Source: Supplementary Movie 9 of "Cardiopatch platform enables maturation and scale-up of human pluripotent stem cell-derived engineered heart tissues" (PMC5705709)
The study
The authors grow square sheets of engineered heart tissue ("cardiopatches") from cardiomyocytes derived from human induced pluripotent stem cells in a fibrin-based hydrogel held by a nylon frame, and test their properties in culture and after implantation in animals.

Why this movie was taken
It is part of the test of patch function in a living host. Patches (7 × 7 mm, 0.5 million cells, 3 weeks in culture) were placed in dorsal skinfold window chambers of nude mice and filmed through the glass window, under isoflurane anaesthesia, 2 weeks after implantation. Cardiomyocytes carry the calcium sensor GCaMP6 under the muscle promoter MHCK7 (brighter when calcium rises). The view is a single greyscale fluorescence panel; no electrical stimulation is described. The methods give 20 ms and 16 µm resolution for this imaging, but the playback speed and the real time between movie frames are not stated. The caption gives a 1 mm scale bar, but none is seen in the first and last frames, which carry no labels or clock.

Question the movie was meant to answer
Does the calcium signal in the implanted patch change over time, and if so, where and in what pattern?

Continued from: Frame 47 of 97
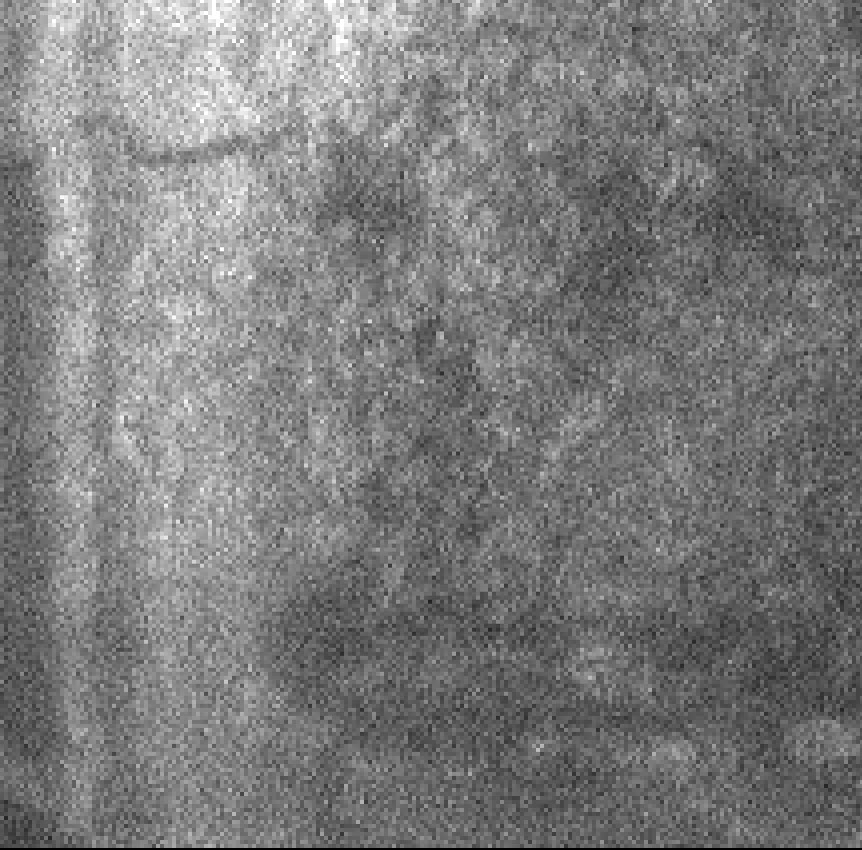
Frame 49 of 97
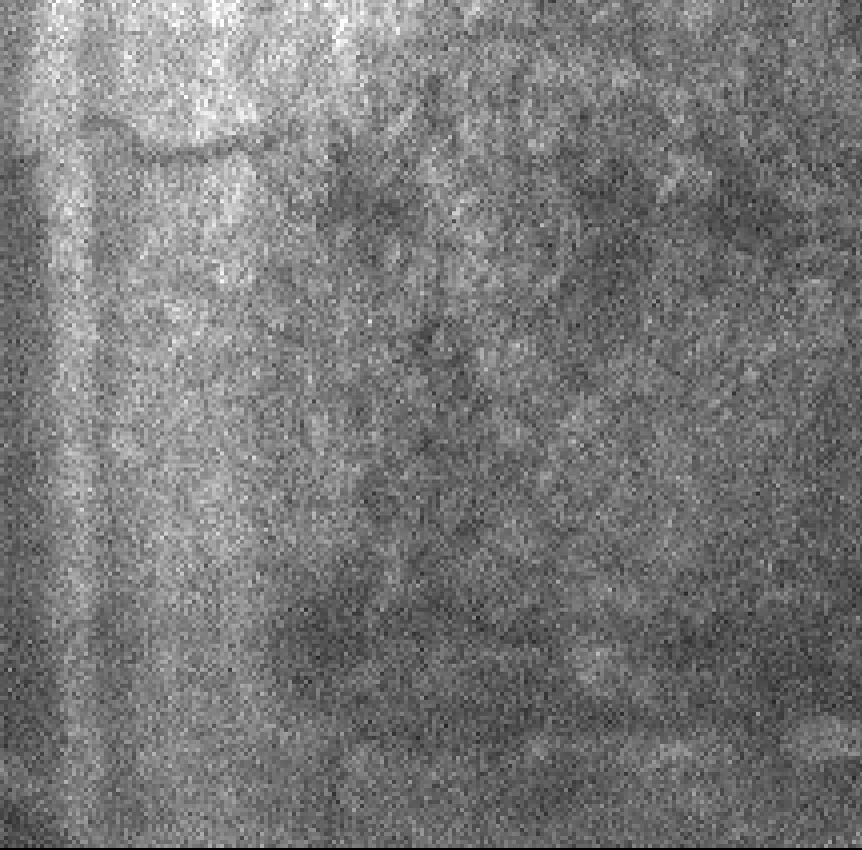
The grafted cardiomyocytes of the sheet now begin to relax as well, so clearance by SERCA and the sodium-calcium exchanger has overtaken supply across the patch. GCaMP6 in the strip between the bands falls to about 72% of its peak rise, and to near 63% toward the patchy edge, and the outer band stands apart from it more clearly again. Beyond the presumed vessel the strip falls just as much, so its remaining brightness comes mainly from a higher resting signal. The sheet starts down from its later crest, to about 90% of its peak rise beside the inner band and slightly more in the middle. The outer band changes little, which favours real loss of calcium signal over a drop in illumination.

The decline is slower than the first rise. This is expected because release is triggered almost at once whereas pumps work progressively, and calcium also leaves GCaMP6 with a delay. The lag between strip and sheet is a difference in recovery time, not proof of a travelling recovery wave. The vessel keeps its course, so contraction remains undetected.

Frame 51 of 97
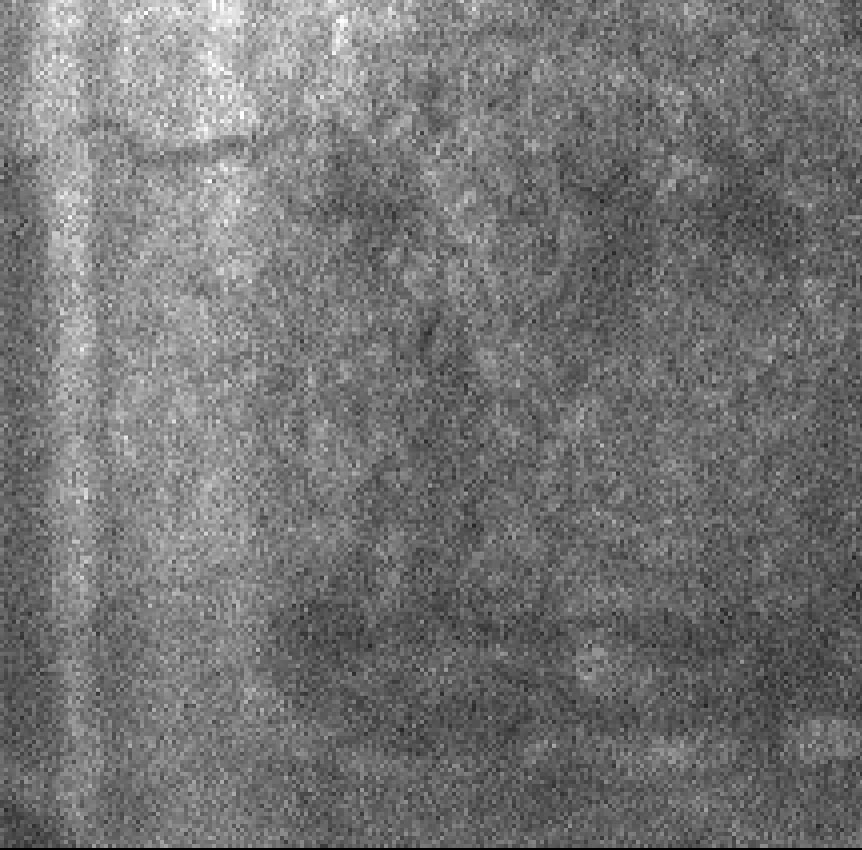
The grafted cardiomyocytes keep relaxing everywhere, with the strip between the bands well ahead of the sheet. GCaMP6 is down to nearly 60% of its peak rise on both sides of the presumed vessel and to about half near the patchy edge, so the inner band begins to stand out again from the tissue it had merged with. The sheet beside the inner band still holds about three quarters of its rise, the middle nearly 80%, and the muscle farthest from the bands about 85%. The corner by the patchy edge has fallen to about two thirds.

Recovery is therefore shared by the whole patch but graded, from the frame side and patchy edge toward the interior. In a coupled beat, neighbouring cells should repolarise at similar times, so a gradual gradient in action potential length is a likely cause; local differences in calcium handling could also produce it.

The vessel keeps its course, so contraction remains undetected. If frames were 20 ms apart, nearly 0.4 s would have passed since onset with the transient incomplete, plausible for immature hiPSC-cardiomyocytes, with calcium leaving the sensor slowly probably prolonging it.

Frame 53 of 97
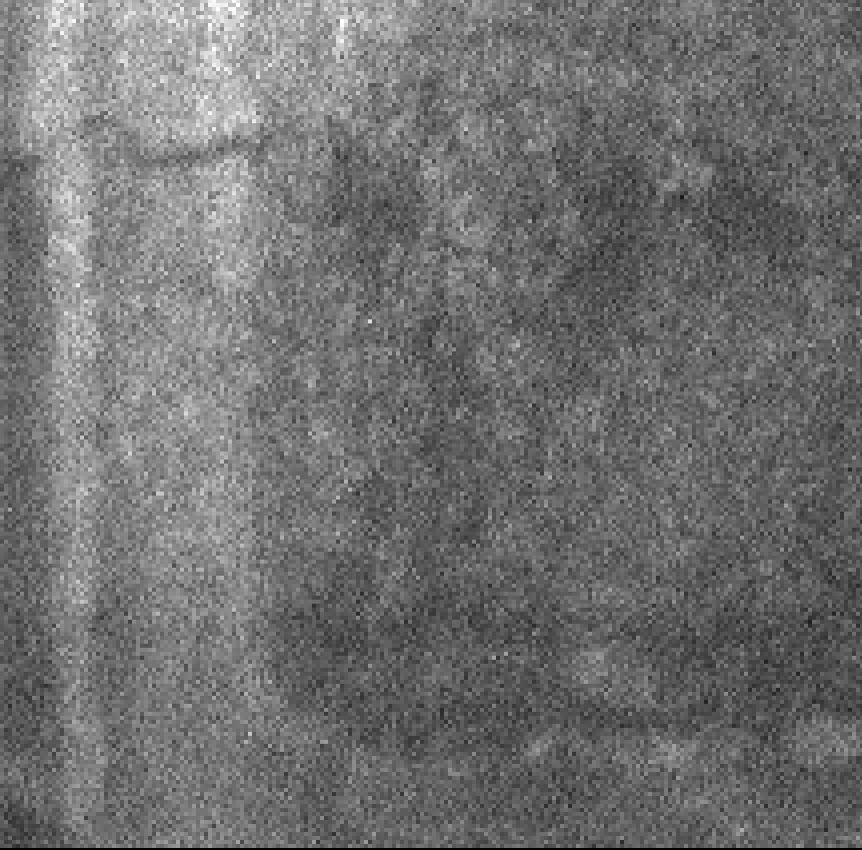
The grafted cardiomyocytes are still lowering cytosolic calcium, now at a similar pace in the strip and the sheet. GCaMP6 between the bands falls to about half of its peak rise, and to about 40% near the patchy edge. The sheet beside the inner band falls from about three quarters to just over 60%, the middle to about two thirds, and the muscle farthest from the bands to three quarters. The inner band's border against the sheet therefore looks sharper. The corner by the patchy edge has fallen to about 60% of its own smaller rise, confirming that it shared the beat.

The sheet does not trail because it clears calcium more slowly once falling; it trails because it started down later. This fits a longer period of calcium supply there, followed by removal through SERCA and the sodium-calcium exchanger at much the same rate. The vessel keeps its course, so contraction remains undetected.

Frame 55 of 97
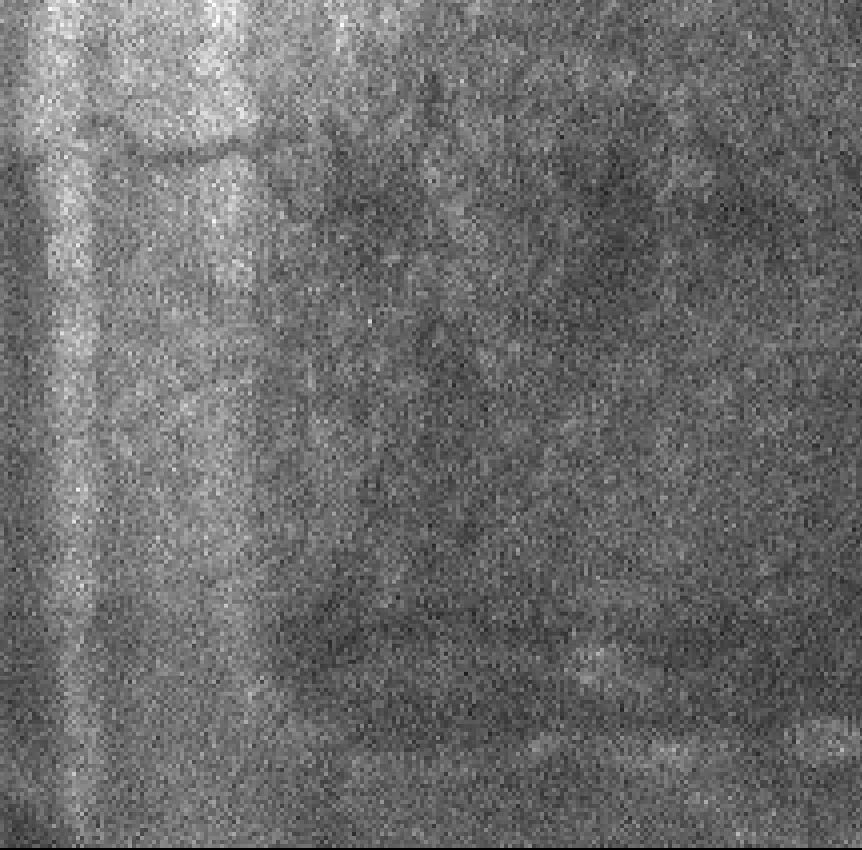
The grafted cardiomyocytes are about midway in clearing the beat's calcium and moving back toward the diastolic level. GCaMP6 in the strip between the bands is down to about 40% of its peak rise, and to about a third near the patchy edge, so both bands stand out more clearly from the muscle between them. The sheet has reached about half of its rise beside the inner band and in the middle, and slightly more in the muscle farthest from the bands, so the earlier graded order persists. The strip beyond the presumed vessel falls in step with the rest and remains bright because it was bright at rest.

SERCA is probably returning most of this calcium to the sarcoplasmic reticulum, rebuilding the store for another beat, while the sodium-calcium exchanger exports the rest. If frames were 20 ms apart, about 0.46 s would have passed since onset. The corner by the patchy edge has also lost about half of its rise. The vessel keeps its course, so contraction remains undetected.

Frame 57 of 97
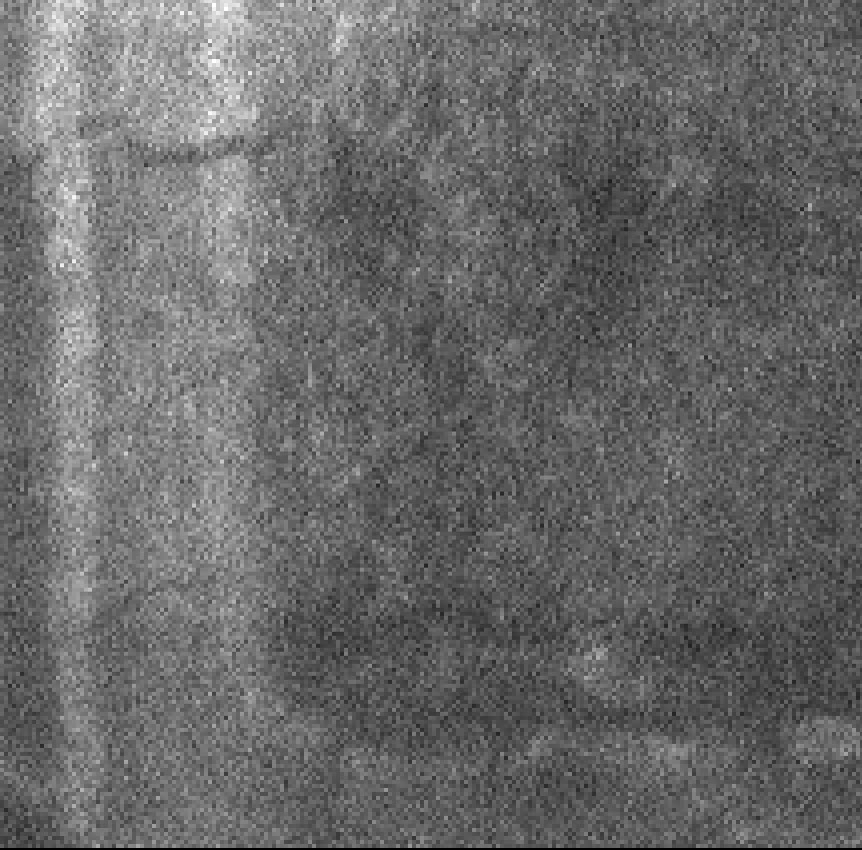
The grafted cardiomyocytes continue to relax, with SERCA and the sodium-calcium exchanger probably still drawing cytosolic calcium down toward its diastolic level. GCaMP6 falls by a similar fraction everywhere: to about 30% of the peak rise between the bands, about 40% in the sheet beside the inner band and in the corner by the patchy edge, and about 45% in the muscle farthest from the bands. The inner band again stands out as a separate structure, much as it did before the beat. The absolute steps are getting smaller, as expected when falling calcium leaves the pumps less to work on, with slow release from the sensor adding to the tail.

The presumed vessel's contrast varies by about as much as it does at rest, so it does not report the transient. The fainter line across the strip nearer the patchy edge keeps its place, which favours a fixed absorber, possibly another vessel. Neither line is clearly displaced, so contraction remains undetected.

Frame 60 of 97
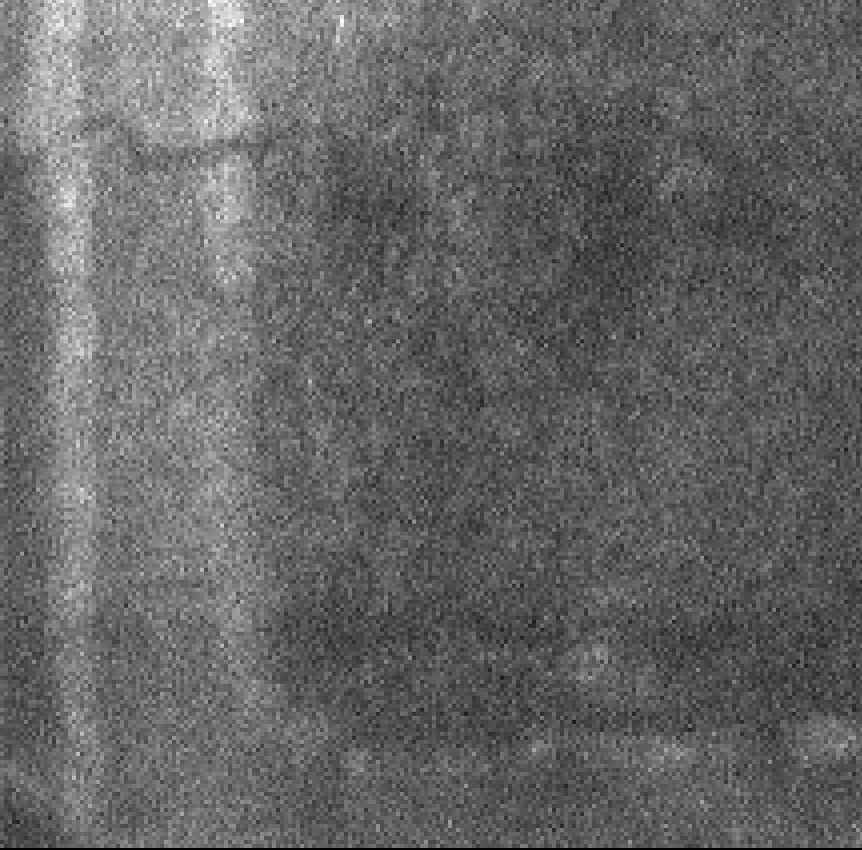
The grafted cardiomyocytes are in the later part of relaxation, with about a fifth to a third of the calcium signal still to clear. GCaMP6 falls to about 22% of its peak rise in the strip between the bands, to about 30% in the sheet and the corner by the patchy edge, and to about 36% in the muscle farthest from the bands. The fall is gradual but well beyond the flicker of a whole region. It follows a roughly exponential course, losing half of what remains in about seven frames. That would be near 0.15 s at 20 ms per frame, longer than the 63 ms half-time with which the GCaMP6f variant releases calcium at 37 °C in solution (PMC5138832), so the cells' own clearance probably dominates, although the variant and tissue temperature are not known.

At 20 ms per frame, about 0.56 s would have passed since onset. Many myocytes have probably repolarised, which would let their L-type channels recover for another beat, but no new rise appears anywhere. The vessel holds its course, so contraction remains undetected.

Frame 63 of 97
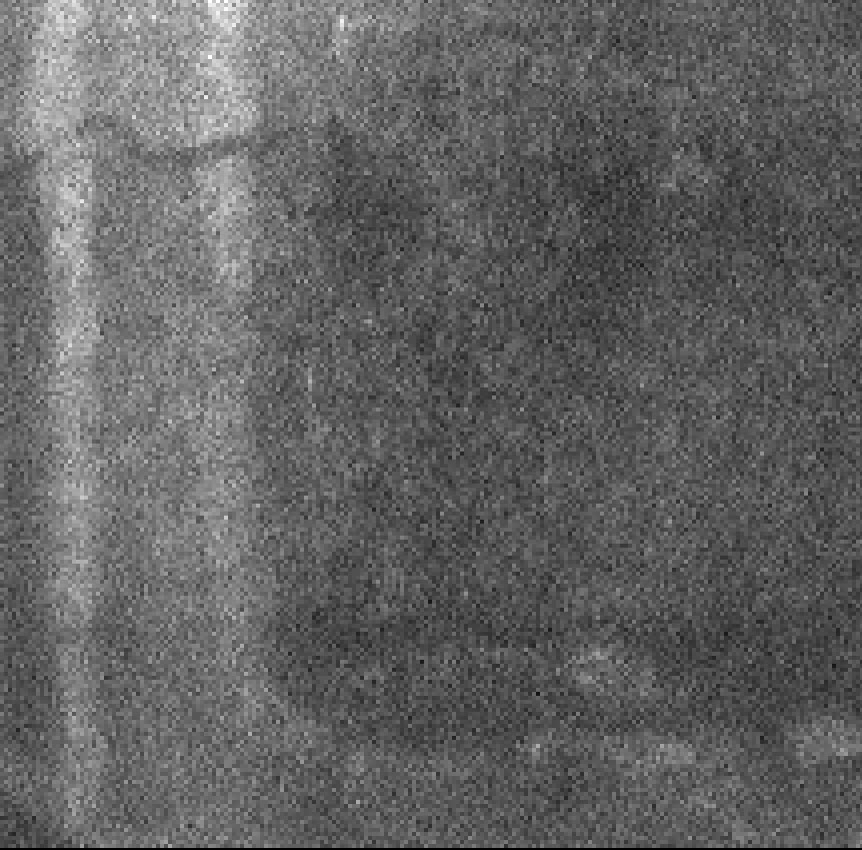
The grafted cardiomyocytes are still clearing the last part of the beat's calcium and have not yet regained their diastolic level. GCaMP6 in the strip between the bands falls from about 22% to 16% of its peak rise, in the sheet from about 30% to 20%, and in the muscle farthest from the bands to about a quarter. These shifts are too small to see reliably by eye in single frames but are consistent over every part of the patch. Removal by SERCA and the sodium-calcium exchanger therefore still exceeds the resting leak. No new rise appears in the strip, the sheet or the dim corner, so the beat has not been followed by a visible early second release.

The muscle beyond the presumed vessel is still brightest, as it was before the beat, so this is a higher resting signal or static background there, not late clearance. If frames were 20 ms apart, about 0.6 s would have passed since onset. The vessel keeps its course, so contraction remains undetected.

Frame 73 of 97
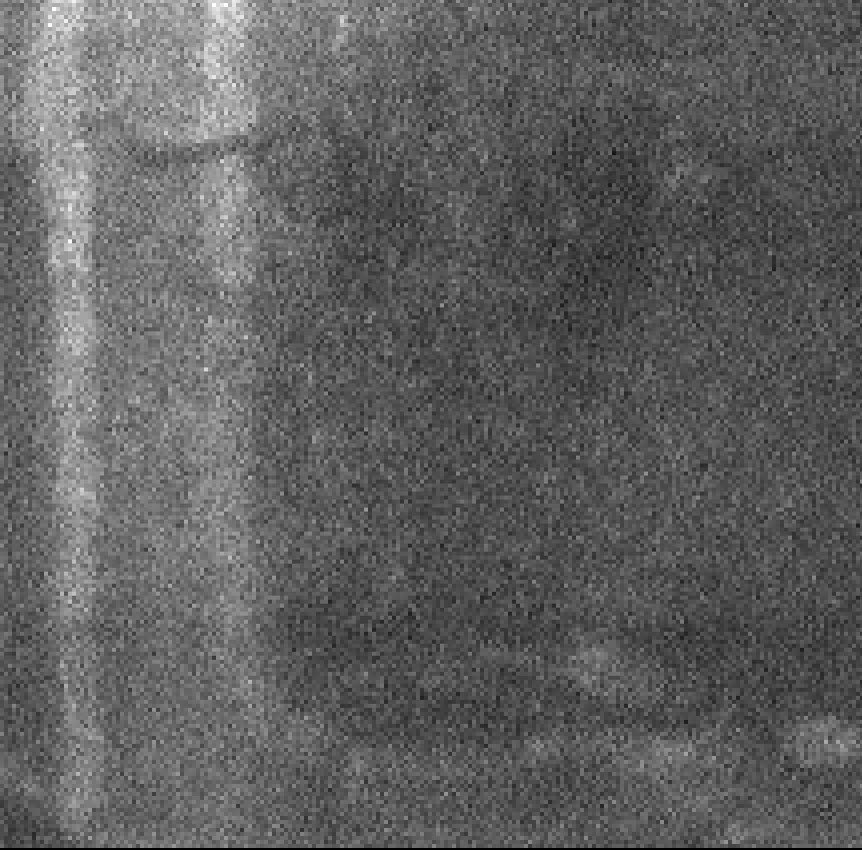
The grafted cardiomyocytes approach rest between beats, with a shallow tail of calcium still clearing. GCaMP6 drifts down across the interval, from 16% to about 9% of the peak rise between the bands and from about 20% to 10% or slightly more in the sheet, a change that only shows over whole regions and many frames. Nothing rises anywhere. SERCA and the sodium-calcium exchanger are probably close to balancing resting leak, although slow release from the sensor could also contribute to the tail. At 20 ms per frame, this adds about 0.2 s without a second release. Having already shown one transient, the muscle is better described as paused than silent, perhaps with pacemaker-like cells slowly depolarising toward threshold without a detectable calcium signal.

The muscle beyond the presumed vessel stays brightest, as at rest before the beat. The vessel's bend beside the outer band fades and returns while its course stays fixed, so this is probably noise, and contraction remains undetected.

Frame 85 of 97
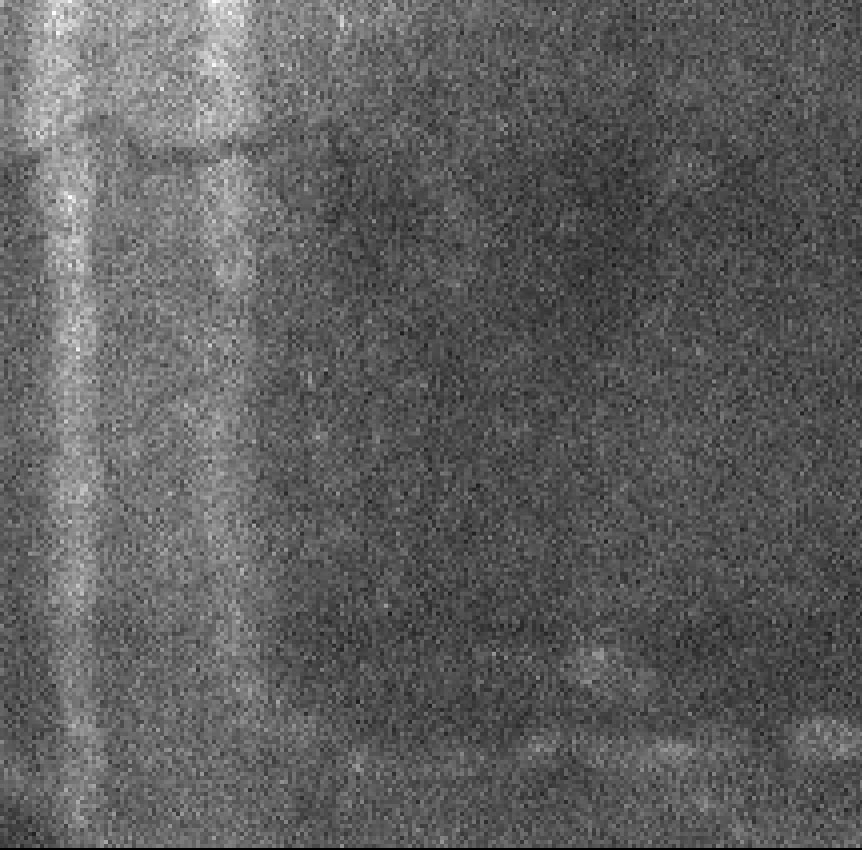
The grafted cardiomyocytes are in diastole, with no sign of a second beat. GCaMP6 settles only slightly further, to about 6 to 8% of its peak rise in the strip and the sheet, so nearly all of the beat's calcium has been cleared, and no local spot brightens repeatedly as an independently firing cell might. Subthreshold pacemaker depolarisation, or small sarcoplasmic reticulum leaks in single cells, would go unseen.

The pause now limits the beating rate: if frames were 20 ms apart, slightly more than 1 s would have passed since onset, so this part of the graft would be firing at fewer than about 60 beats per minute. That is plausible for spontaneous hiPSC-cardiomyocyte tissue, and isoflurane might contribute, but one transient cannot show whether the rhythm is regular.

The presumed vessel varies in contrast without changing course, so contraction remains undetected.

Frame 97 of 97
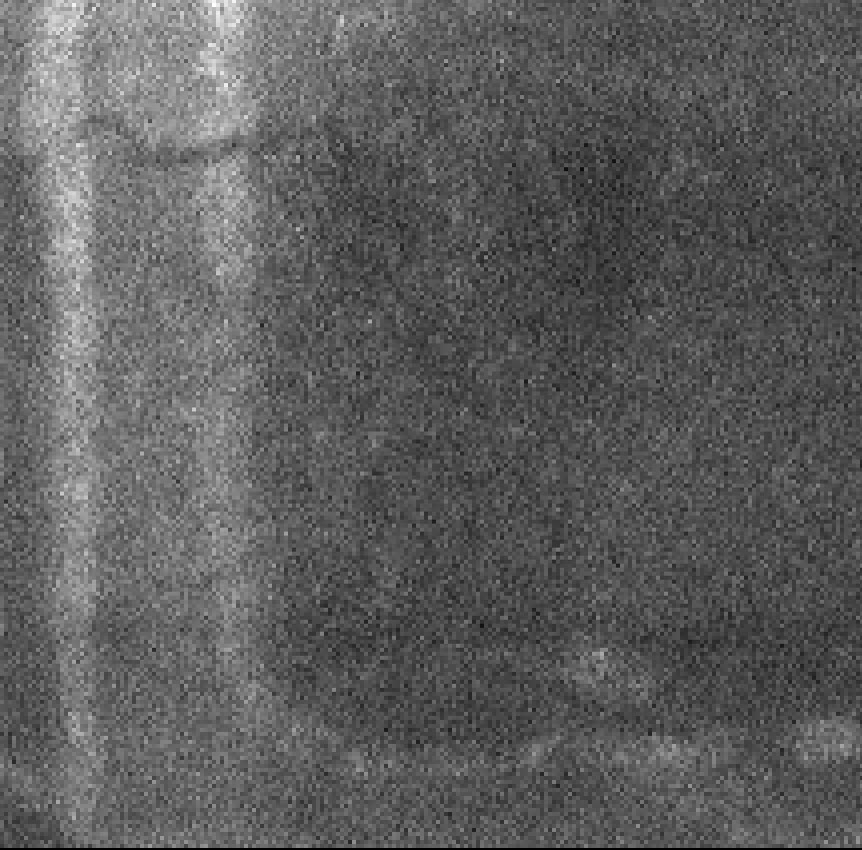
The grafted cardiomyocytes stay in diastole to the end of the movie. GCaMP6 comes to within about 3 to 5% of its peak rise above the starting level in the strip and the sheet, and no new rise appears. At 20 ms per frame, about 1.3 s would have passed since onset without a second beat, implying fewer than about 46 beats per minute if the rhythm is regular, which one transient cannot show.

The movie therefore captures one calcium transient of the whole visible patch. It began everywhere within about a frame, crested first between the bands and a few frames later in the sheet, and then decayed roughly exponentially, earliest near the frame side and patchy edge and latest in the muscle farthest from the bands. This shared onset, with no independent flickering, favours surviving, electrically coupled muscle two weeks after implantation. Activation direction and speed stay unresolved because conduction in a well-coupled patch would cross the view in about one frame.

The presumed vessel keeps its course, its contrast does not report the beat, and contraction was never established.

